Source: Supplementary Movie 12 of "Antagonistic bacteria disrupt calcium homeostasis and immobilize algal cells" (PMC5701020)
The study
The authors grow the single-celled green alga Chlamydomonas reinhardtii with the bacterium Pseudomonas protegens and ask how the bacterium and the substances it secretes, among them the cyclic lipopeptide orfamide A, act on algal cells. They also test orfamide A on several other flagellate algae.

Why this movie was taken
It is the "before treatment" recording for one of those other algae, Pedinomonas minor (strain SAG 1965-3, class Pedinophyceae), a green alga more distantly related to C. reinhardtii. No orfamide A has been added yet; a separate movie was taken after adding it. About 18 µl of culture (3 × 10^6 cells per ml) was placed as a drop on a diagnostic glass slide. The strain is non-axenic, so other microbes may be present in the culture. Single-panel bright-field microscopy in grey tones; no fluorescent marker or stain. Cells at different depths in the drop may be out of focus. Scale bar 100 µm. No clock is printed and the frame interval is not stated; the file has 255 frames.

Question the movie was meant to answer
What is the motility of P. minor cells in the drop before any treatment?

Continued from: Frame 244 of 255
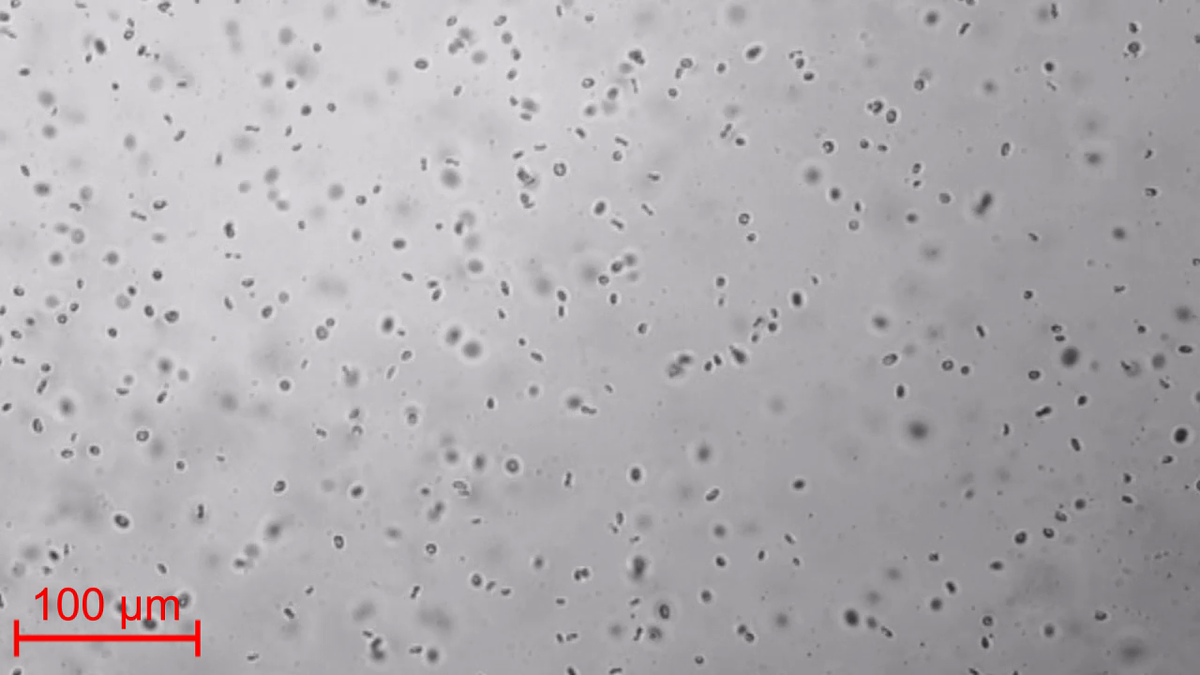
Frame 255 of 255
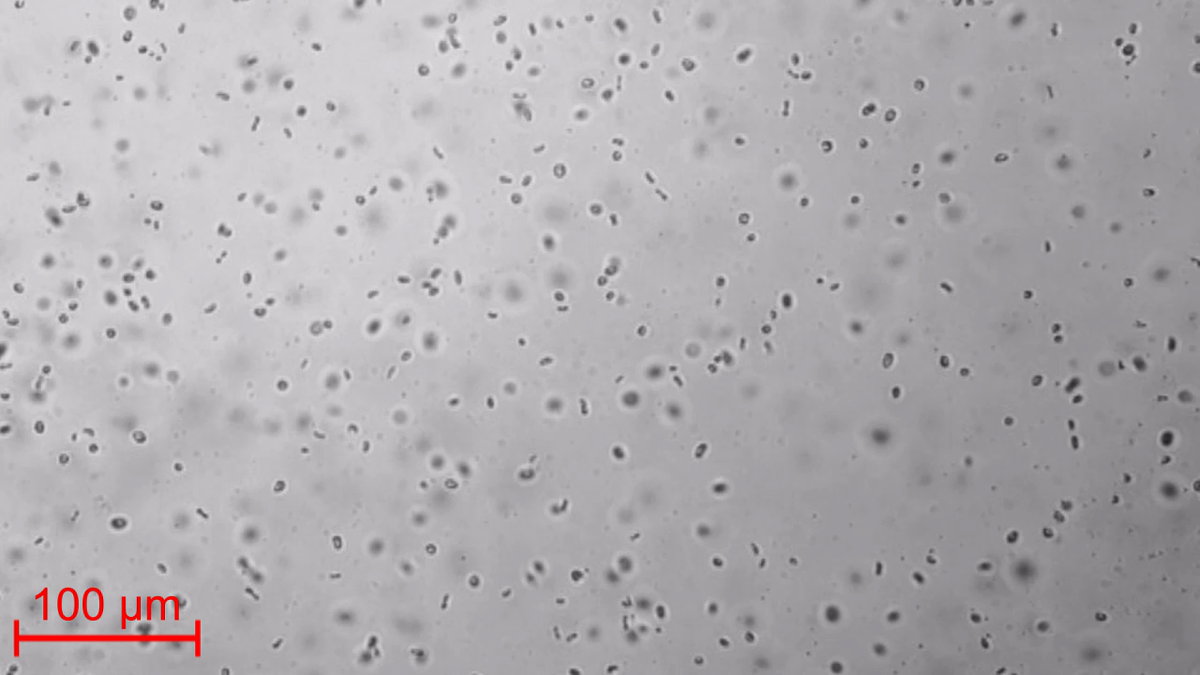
Untreated *P. minor* still have motile cells at the end of the recording. In the left part of the field, an oval cell swims about 125 µm by frame 253 on a nearly straight path, in even steps, until it reaches a settled dark cell. By the last frame it has probably passed to that cell's far side, with no clear loss of speed. Two other swimmers run about 140 µm each through the same half of the field, one of them continuing the route it had begun from the top edge. All three go partly with the drift, but nearby blurred cells shift only about 4 to 10 µm, so flagellar propulsion supplies nearly all the travel.

Below these routes, the two-lobed body noted earlier still swings back and forth in place, as expected of loose attachment under changing torque, while several oval cells stay settled. Drift on the right is about 5 to 15 µm.

The untreated baseline is therefore a mixture of persistent and intermittent swimmers, circling and pivoting bodies, and stationary or drifting cells. Immobility after orfamide A would be meaningful only as a change from this mixture, because stationary cells are already common here.

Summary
*Pedinomonas minor* normally swims with a single flagellum, whose dynein-driven bending must continue to keep so small a cell moving through viscous water. The flagella are not resolved here, so their activity is inferred from cell movement. Throughout the recording, swimming is widespread: in each interval of about 11 to 18 frames, roughly 25 to 50 bodies travel more than 40 µm, in many directions, while about a third or more of those that can be followed shift by less than 3 µm. The longest clear run belongs to a large oval, pale-centred cell that crosses most of the field between frames 195 and 243, about 530 µm, without a visible stop. Others swim 80–100 µm on diverging routes (frames 48–63) and 125–150 µm near the end (frames 244–255). Some change depth as they travel (frames 41–48 and 156–160). Others switch state: one settled cell departs after about frame 148 while a swimmer halts around frame 151, and another leaves its neighbours after frame 197. A narrow body circles at one spot on a path about 17 µm across from frame 1 until at least frame 125, and one is circling close by at frames 207–222. Narrow or two-lobed bodies pivot in place, probably loosely tethered. Passive drift carries blurred cells about 5 to 14 µm per interval on the left and usually more, up to about 27 µm, on the right.

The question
Before treatment, many *P. minor* cells are actively motile, within a mixture of persistent swimmers, intermittent swimmers, circling and pivoting bodies, and settled or drifting cells. The movie answers this partly. Active swimming is clear: neighbours take opposing routes (frames 91–103), cells advance against the drift (frames 48–63 and 127–140), and late runs far exceed local flow (frames 195–255). The exact swimming fraction is uncertain because cells leave focus and cross paths, and true speed is unknown because the frame interval is not stated. The frames are also unevenly spaced: swimmers move only about half as far in every third step, so a pause of one frame is not evidence of a changed beat. Some small movers could be bacteria. The movie cannot show orfamide A's effect; it supplies the comparison, in which both swimming and stationary cells are common.

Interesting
First, individual cells seem to switch between resting and swimming (frames 148–156 and 195–207). This could be controlled starting and stopping of the beat, or attachment to and release from glass. I am moderately sure of the switching, but not of its cause. High-speed imaging of the flagellum on non-stick and plain glass would separate these.

Second, a narrow body about 6 µm long circles steadily, once in about four frames, for more than thirty turns, and a broader, pale-centred cell near it also loops early on (frames 1–19). Swimming close to the glass could bend the path, or the beat itself could be asymmetric. The circling is certain; whether the narrow body is an edge-on alga or a bacterium is not. Chlorophyll fluorescence would identify it, and moving the focus away from the glass would show whether circling is confined to the surface.

Third, some two-lobed bodies turn steadily in one sense (frames 127–140 and 207–219), while others swing back and forth (frames 103–116 and 232–255). They could be tethered cells with different beat patterns, dividing algae or bacterial pairs. The turning is fairly certain; identity and cause are not. An axenic culture and a flagellar inhibitor would test this.

